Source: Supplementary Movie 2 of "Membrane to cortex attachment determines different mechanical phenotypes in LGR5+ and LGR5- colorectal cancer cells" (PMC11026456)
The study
The authors use patient-derived colorectal cancer organoids, engineered so that TdTomato is expressed from the endogenous LGR5 promoter, to compare the mechanical behaviour of LGR5+ cancer stem cells and LGR5- cells.

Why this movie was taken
It is a representative example of single cells held under confinement. Organoids were dissociated and sorted, and LGR5+ and LGR5- cells were mixed 1:1 and confined between two parallel low-adhesion (PLL-g-PEG coated) surfaces with a dynamic confiner. The text cites the movie with the 4.5 µm height; the legend itself gives no height. The organoid line is probably PDO7, the main model. Red: TdTomato, LGR5+ cells; LGR5- cells are unlabelled and seen in the greyscale transmitted-light image. Blue: all nuclei. Green is not explained in the legend; the methods describe a Blue/Green viability kit used to track nuclei and detect dead or dying cells, so it is probably the dead-cell dye. Single panel, one image every 5 min for 100 min (21 frames). Scale bar 25 µm.

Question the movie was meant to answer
How do LGR5+ and LGR5- cells respond to confinement without adhesion, and do the two populations differ?

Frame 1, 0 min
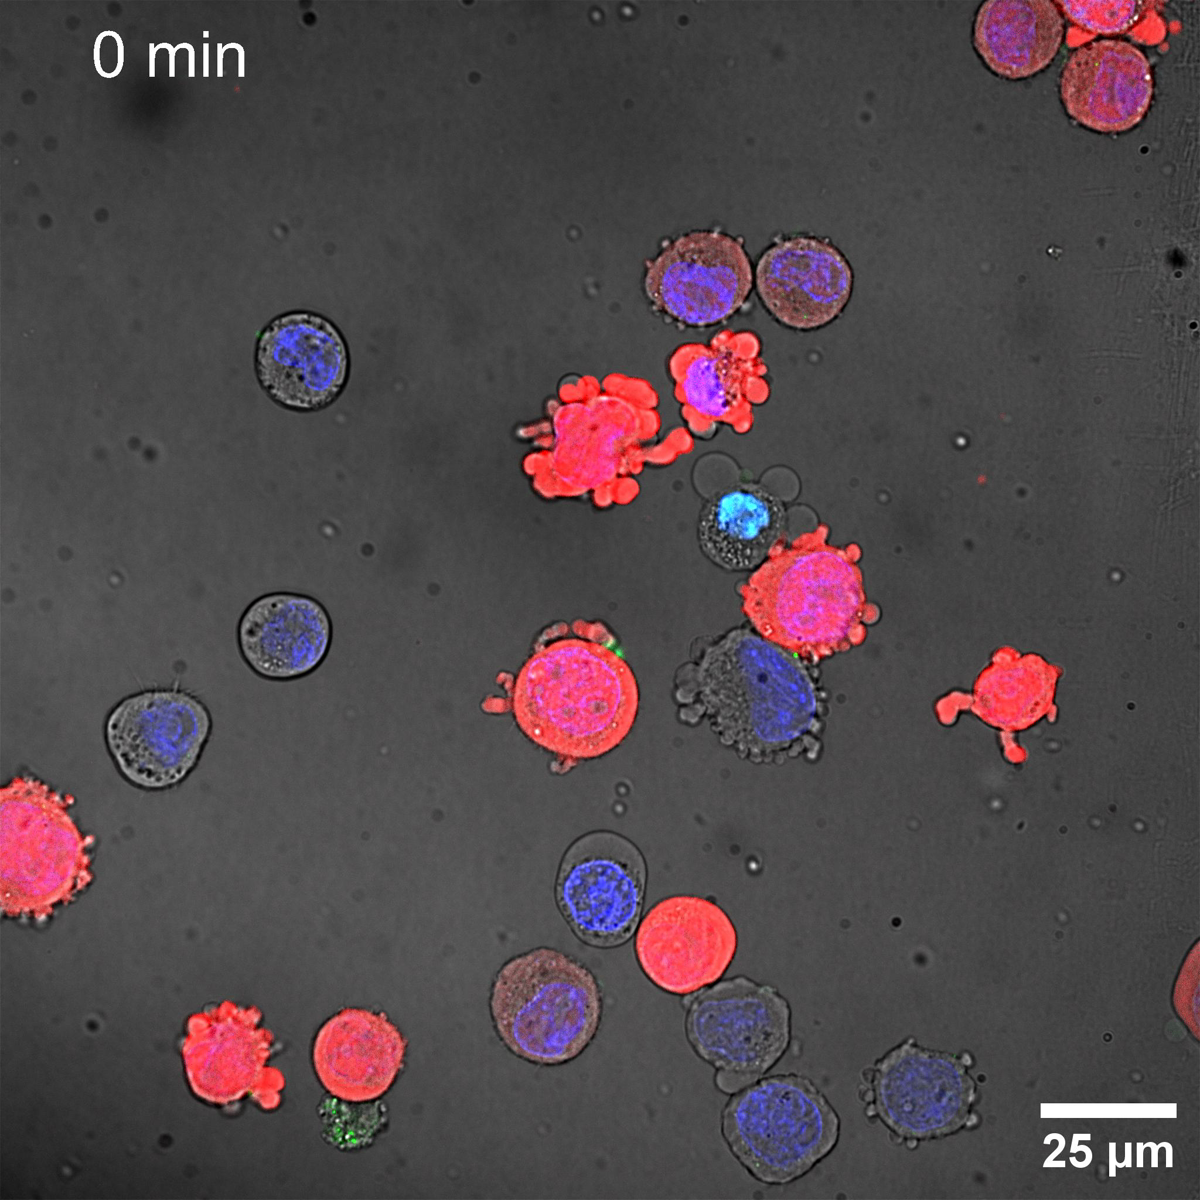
These are single colorectal cancer cells taken out of their organoids, with no neighbours to hold and, on PLL-g-PEG, almost nothing to grip. Their shape is therefore set mainly by the actomyosin cortex under the membrane, internal pressure, and the nucleus, the stiffest large organelle. Squeezing a cell to a few micrometres forces it to spread sideways and flattens its nucleus. In other cell types, nuclear stretch activates cPLA2 and raises myosin II contractility. Where the cortex tears or the membrane detaches, pressure inflates a bleb, which normally retracts once actin and myosin reassemble beneath it. The experiment asks whether LGR5+ and LGR5- cells handle this load differently.

At this first time point many cells are already blebbing. Several cells with strong TdTomato carry large lobes or long, finger-like protrusions filled with reporter, so cytoplasm has flowed into them. Other LGR5+ cells are smooth, weakly TdTomato-positive cells are mostly round, and some LGR5- cells also bleb, so LGR5 status alone does not predict shape. One unlabelled cell has a compact nucleus positive for the probable death dye and clear, balloon-like blisters, suggesting a failed membrane rather than active blebbing. A single frame cannot show whether the other blebs are cycling.

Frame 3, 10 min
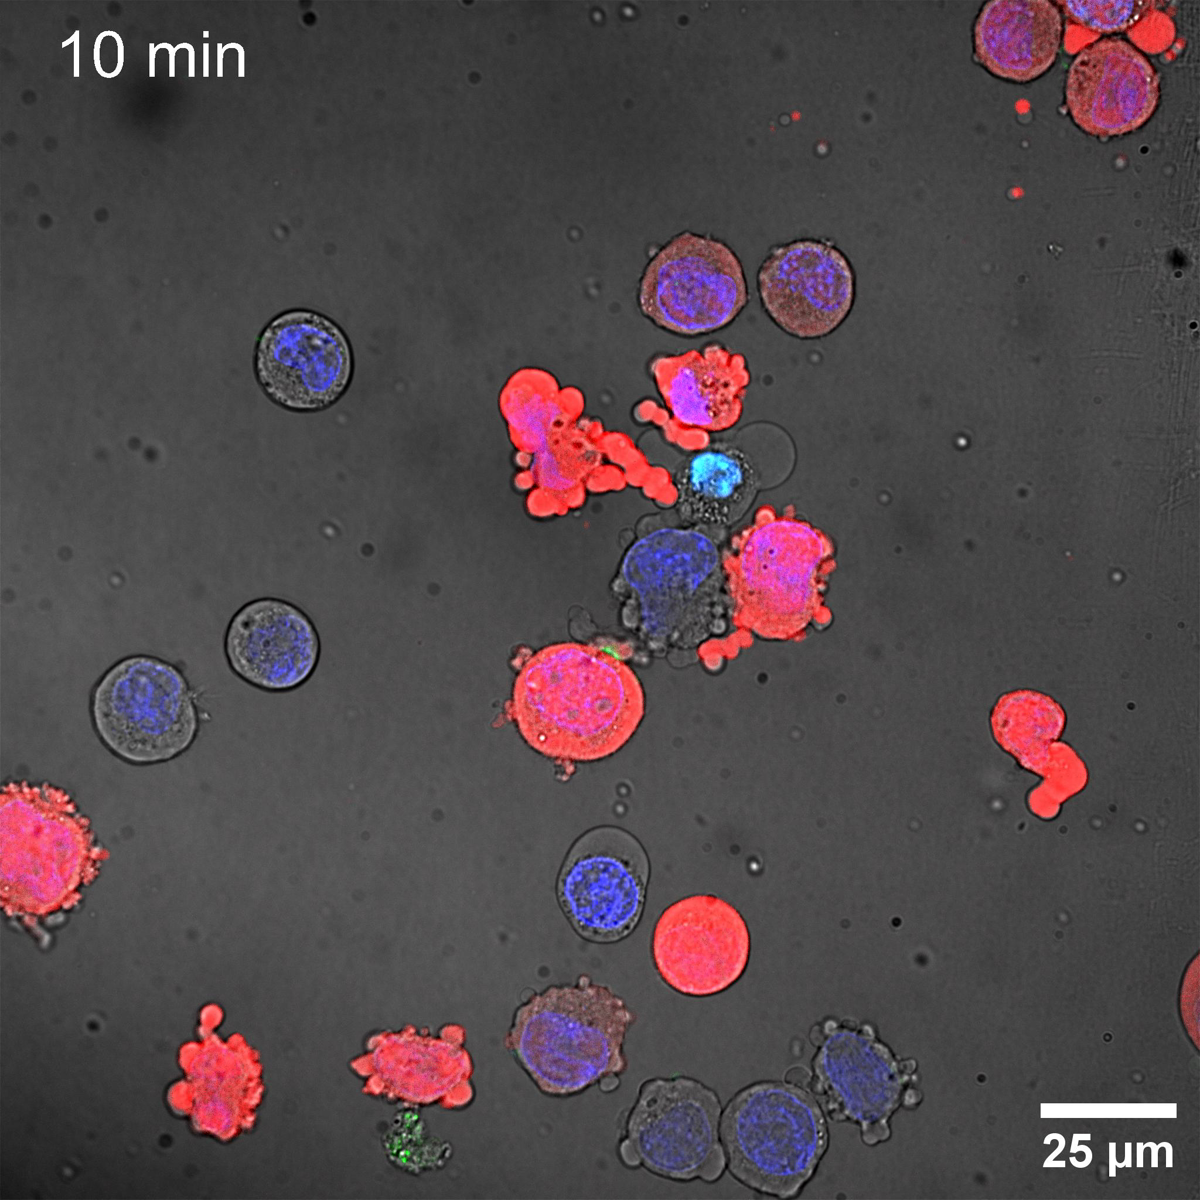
The blebs in many cells are now clearly active: at 5-minute sampling, lobes have disappeared and others have formed elsewhere around the rim. That turnover implies that cortex rebuilds and contracts beneath old blebs while pressure pushes membrane out at weaker sites. Some LGR5+ cells go further and polarise. The isolated one replaces two thin protrusions with a single broad lobe joined by a neck, its nucleus still in the rear body, and the cell shifts about 11 µm, over half its diameter. Another extends a beaded arm, probably blebs budding from blebs, while its nucleus becomes elongated.

Blebbing also switches state. A smooth LGR5+ cell and a smooth, weakly TdTomato-positive cell begin to bleb, while another weak cell calms. Among LGR5- cells, some keep blebbing and others stay round. The dye-positive cell's blisters change but remain clear, consistent with passive swelling; the whole cell is also carried about 10 µm in the first five minutes, probably by its neighbours or by local flow, so displacement alone does not show migration here. TdTomato-filled fragments appear near the corner cluster, probably pinched-off blebs.

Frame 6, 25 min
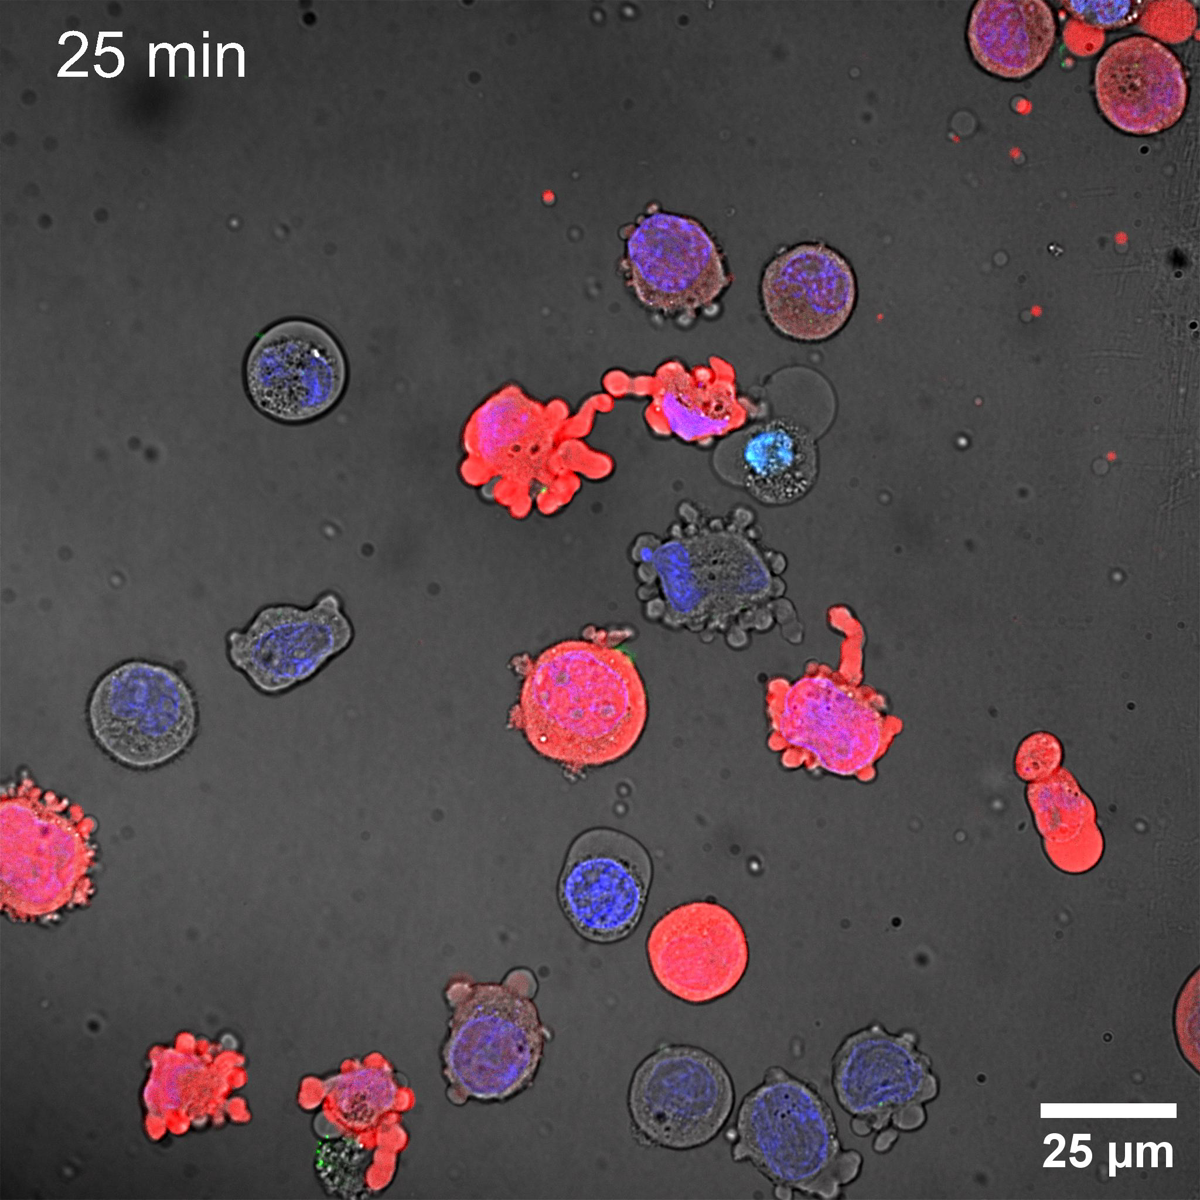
The isolated LGR5+ cell now drives its nucleus through its own neck. The nucleus sits in the rear body at 10 min, straddles the constriction at 15 and lies in the former lobe by 20, leaving a small nucleus-free rear lobe and a smooth front, and the cell gains about 11 µm. Rear contraction would drive contents forward in this way, although it is not imaged. The LGR5+ cell beside the large blebbing LGR5- cell moves about 26 µm, more than its own diameter, while several smooth cells barely move. Its new arm points back the way it came, so the arm did not lead. The dye-positive cell is also displaced by about 11 µm, so pushing by neighbours or local flow cannot be separated from the cell's own contraction.

LGR5- cells respond too. Two smooth ones sprout lobes only in the last five minutes, one of them elongating. A third keeps a smooth edge, but its granules gather into a core with the nucleus pressed aside and a clear rim beneath the membrane, probably swelling or membrane parting from the cell body. In the large one, the nucleus bends around its contents. A weakly TdTomato-positive cell calms, then blebs again and moves, so quiescence is reversible. The smooth, strongly LGR5+ cell stays smooth, again separating reporter level from response.

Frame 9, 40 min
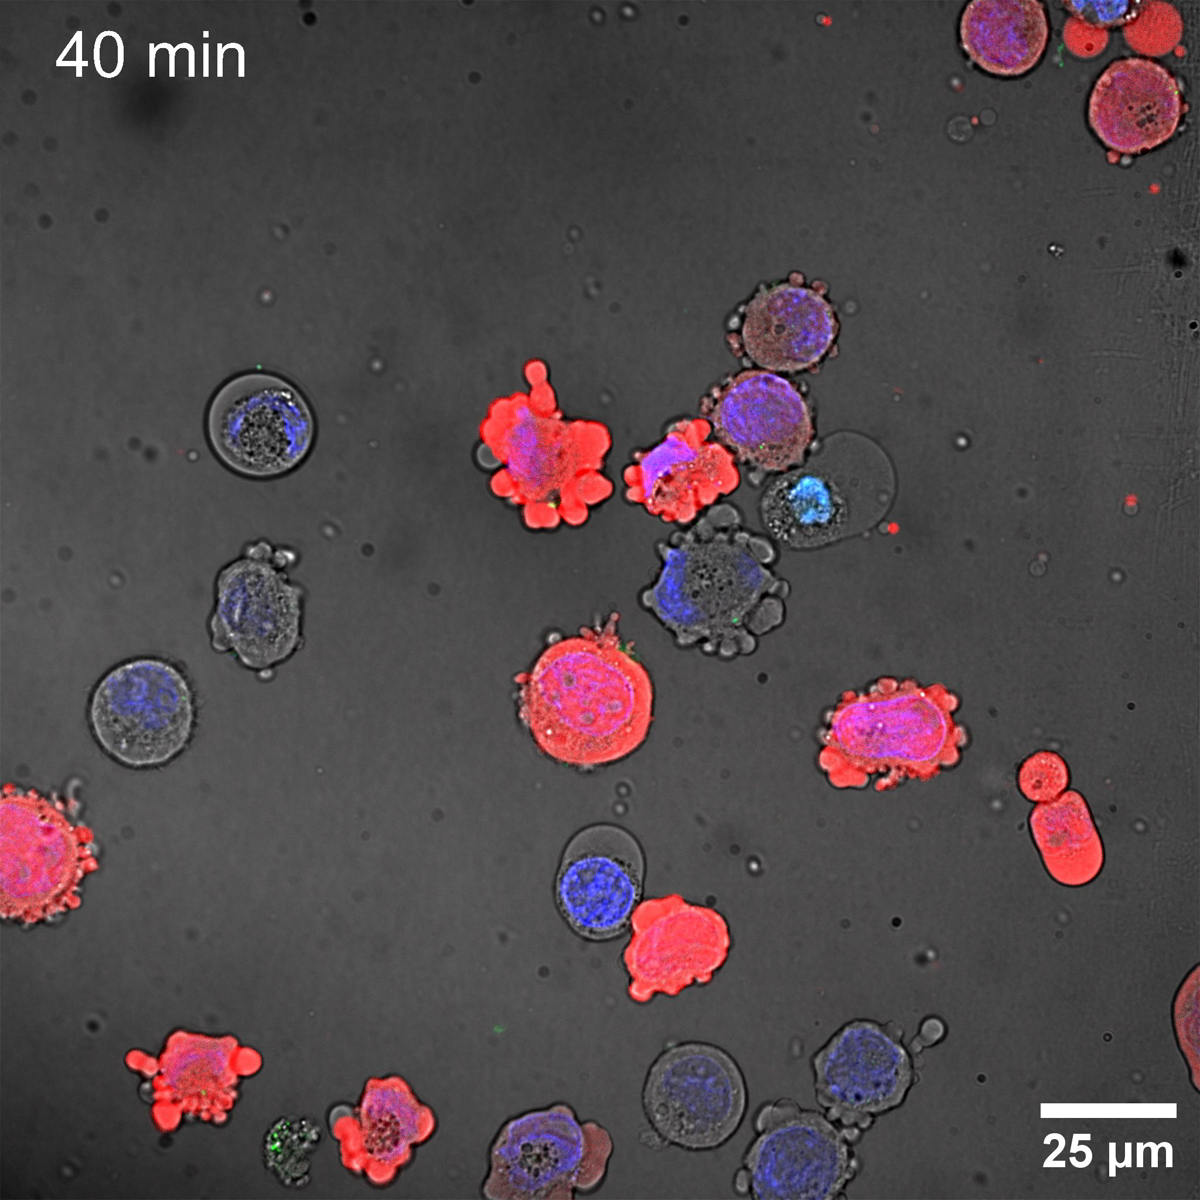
Confinement keeps recruiting cells that had seemed passive. The smooth, strongly LGR5+ cell holds its round shape until 35 minutes, then becomes lobed and angular within five, so its earlier calm was a delay rather than resistance. Such a sharp switch probably reflects contractility crossing a threshold or the cortex giving way locally; contact with its neighbour could contribute. A weakly TdTomato-positive cell that was smooth at 25 minutes also begins blebbing, while one LGR5- cell goes from two lobes to smaller blebs around its rim.

LGR5+ arms remain transient: several have withdrawn within five minutes, as cortex rebuilding and contraction would predict. The isolated LGR5+ cell keeps its neck and its front-placed nucleus but advances only about 3 µm, so polarity alone does not give sustained migration.

One weakly positive cell travels about 33 µm, nearly two diameters, into the central group. The dye-positive cell and the clear-rimmed LGR5- cell each shift by more than 10 µm as well, although neither shows active blebs, so pushing by neighbours or uneven local flow probably contributes to such journeys. The dye-positive cell's blisters have become one larger, clear blister, again consistent with passive swelling.

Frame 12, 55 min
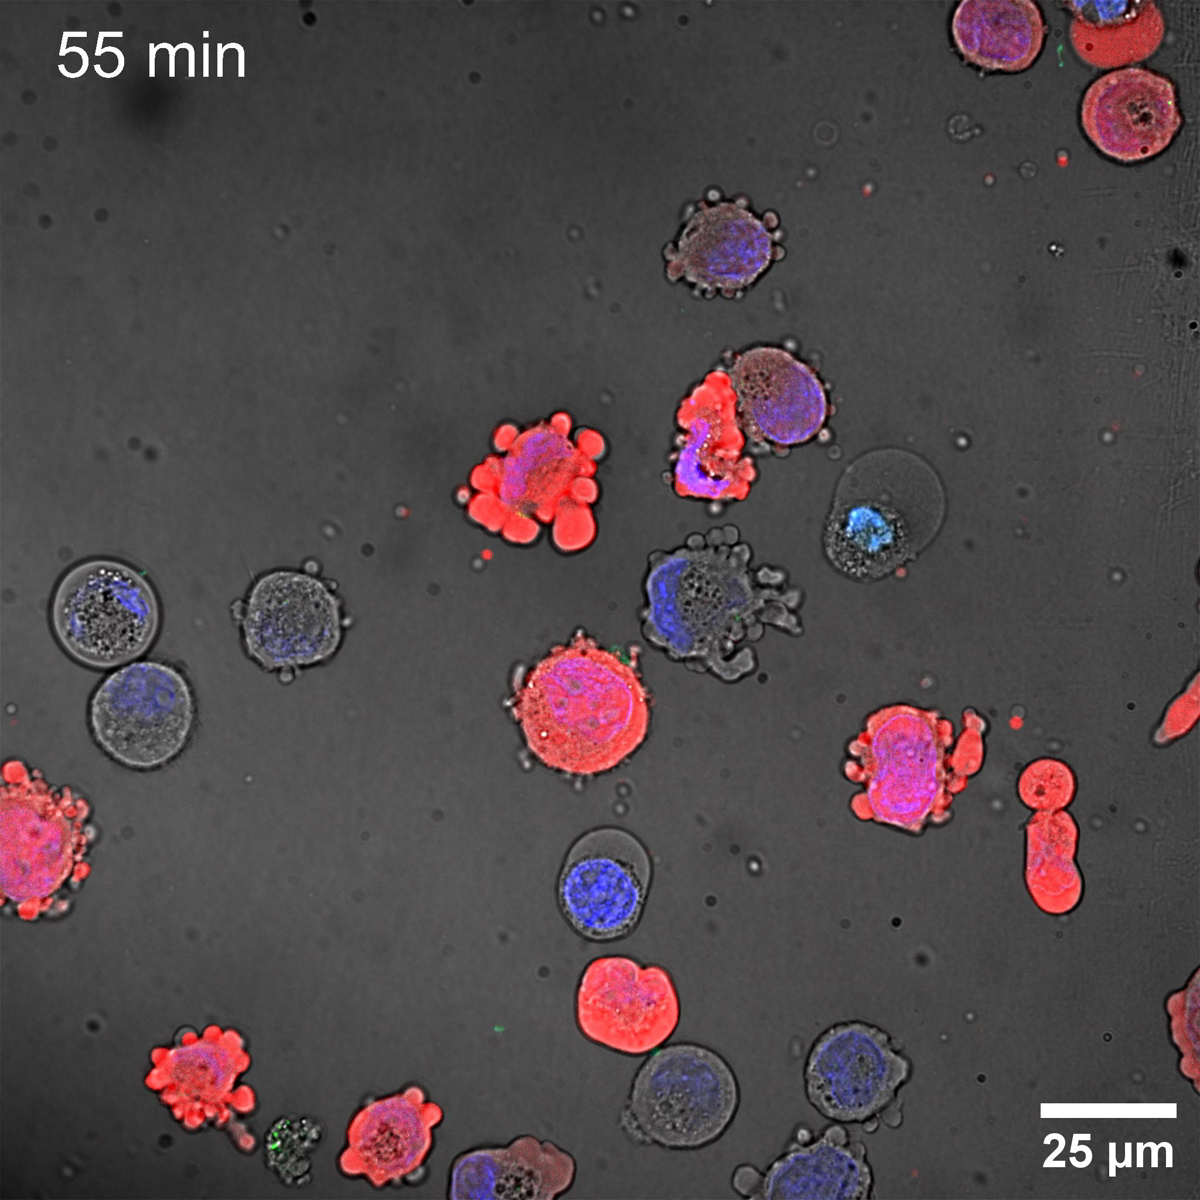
Both populations can build the same long, transient arm. The large LGR5- cell sends a beaded process about 22 µm long, roughly its own diameter, toward an LGR5+ cell by 45 min, loses it by 50 min, and then makes shorter, branching protrusions. Cytoplasm probably keeps breaking through at a bleb's weak tip until cortex reassembles and pulls it back. The LGR5+ cell it pointed at then grows its own arm, which is shorter by 55 min. The late-responding, strongly LGR5+ cell passes from several lobes to a rounder, merely notched outline, so its switch is at least partly reversible; it has moved about 14 µm since it began to lobe. In the small central LGR5+ cell, the nucleus is strongly bent, with vesicle-rich cytoplasm in its hollow.

The clear-rimmed LGR5- cell travels about 45 µm without blebs, half of it in the last five minutes, and meets a still neighbour. Its movement is probably passive, yet it reaches over 4 µm/min. A nearby cell shifts the other way, suggesting uneven local flow or grip. The isolated LGR5+ cell lengthens and gains a second waist, but barely advances.

At the field edge, two smooth TdTomato-filled balloons on one bright-nucleus cell fuse into one, so such blisters can hold cytosol.

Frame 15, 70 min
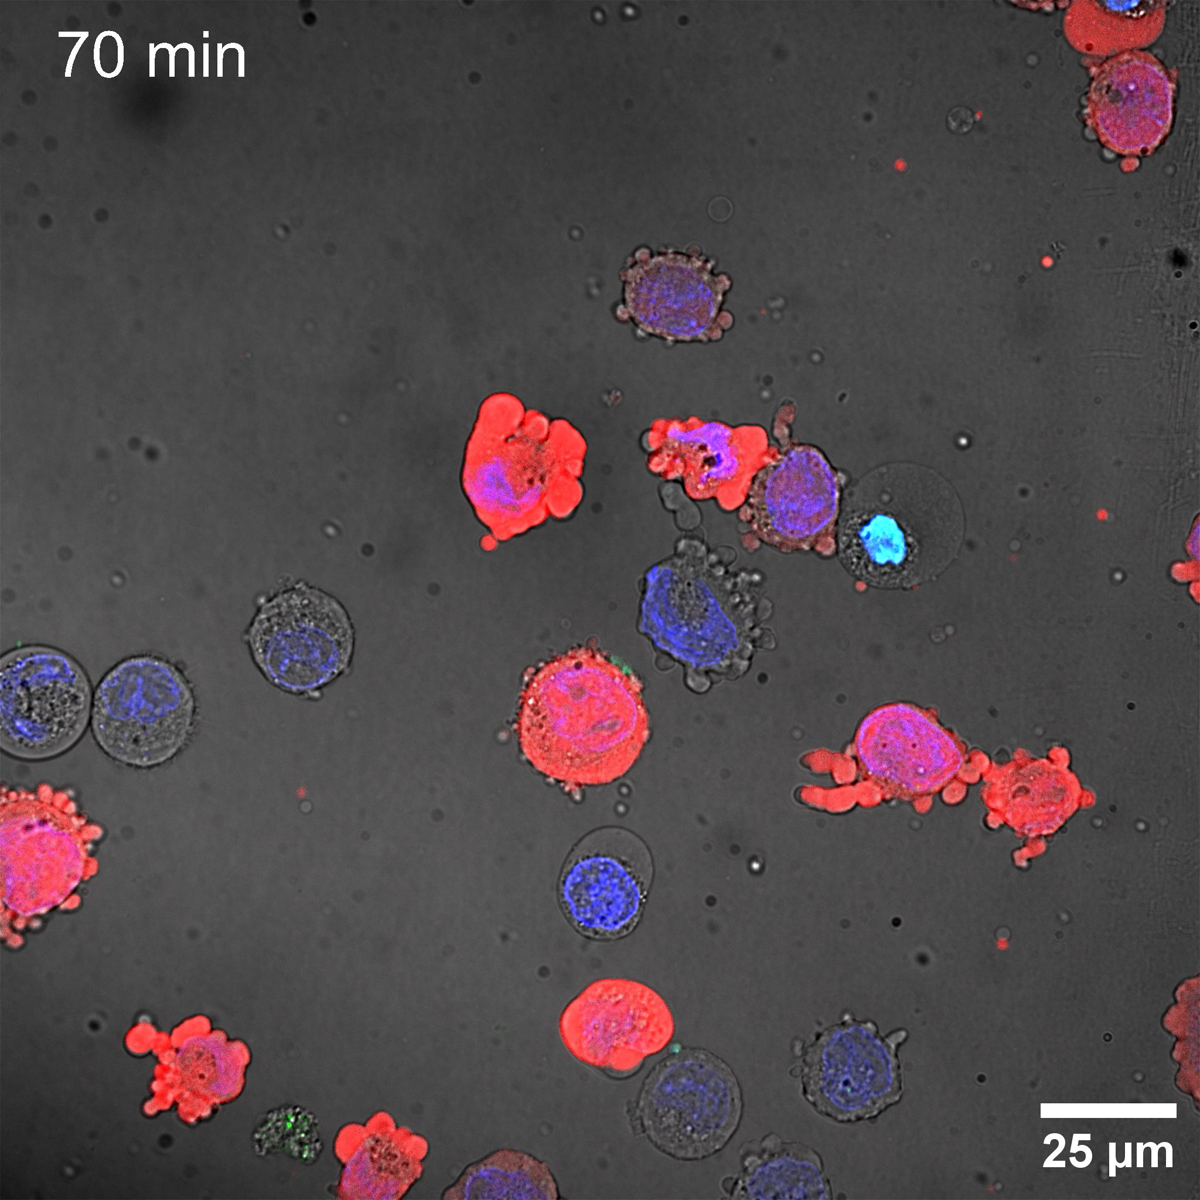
Polarised and many-bleb shapes now look interchangeable. The isolated LGR5+ cell folds its front by 60 min; by 65 its rear lobe has swollen while the nucleus lies in the shrunken, folded part, and by 70 it is a single body blebbing all around its rim beside another LGR5+ cell. Cortical weakness and contraction have probably stopped being confined to opposite ends. Another LGR5+ cell does the reverse: many blebs give way to one large lobe, then a long arm by 65 min with the nucleus near its base. Five minutes later the arm is gone, with little net displacement.

A round LGR5+ cell with only small blebs enters the field by 60 min, and what is probably the same cell is leaving about 37 µm away at 65. Travel at about 7 µm/min therefore need not involve a leading lobe, and passive transport is possible.

The focal plane shifts between 60 and 65 min, so the brighter dye-positive nucleus, its fainter blister edge and the broader-looking nucleus of the large LGR5- cell cannot be read as new leakage or nuclear relaxation. The small LGR5+ cell's nucleus stays contorted. Another clear-blistered LGR5- cell keeps its shape and remains dye-negative, so such a blister alone does not prove death.

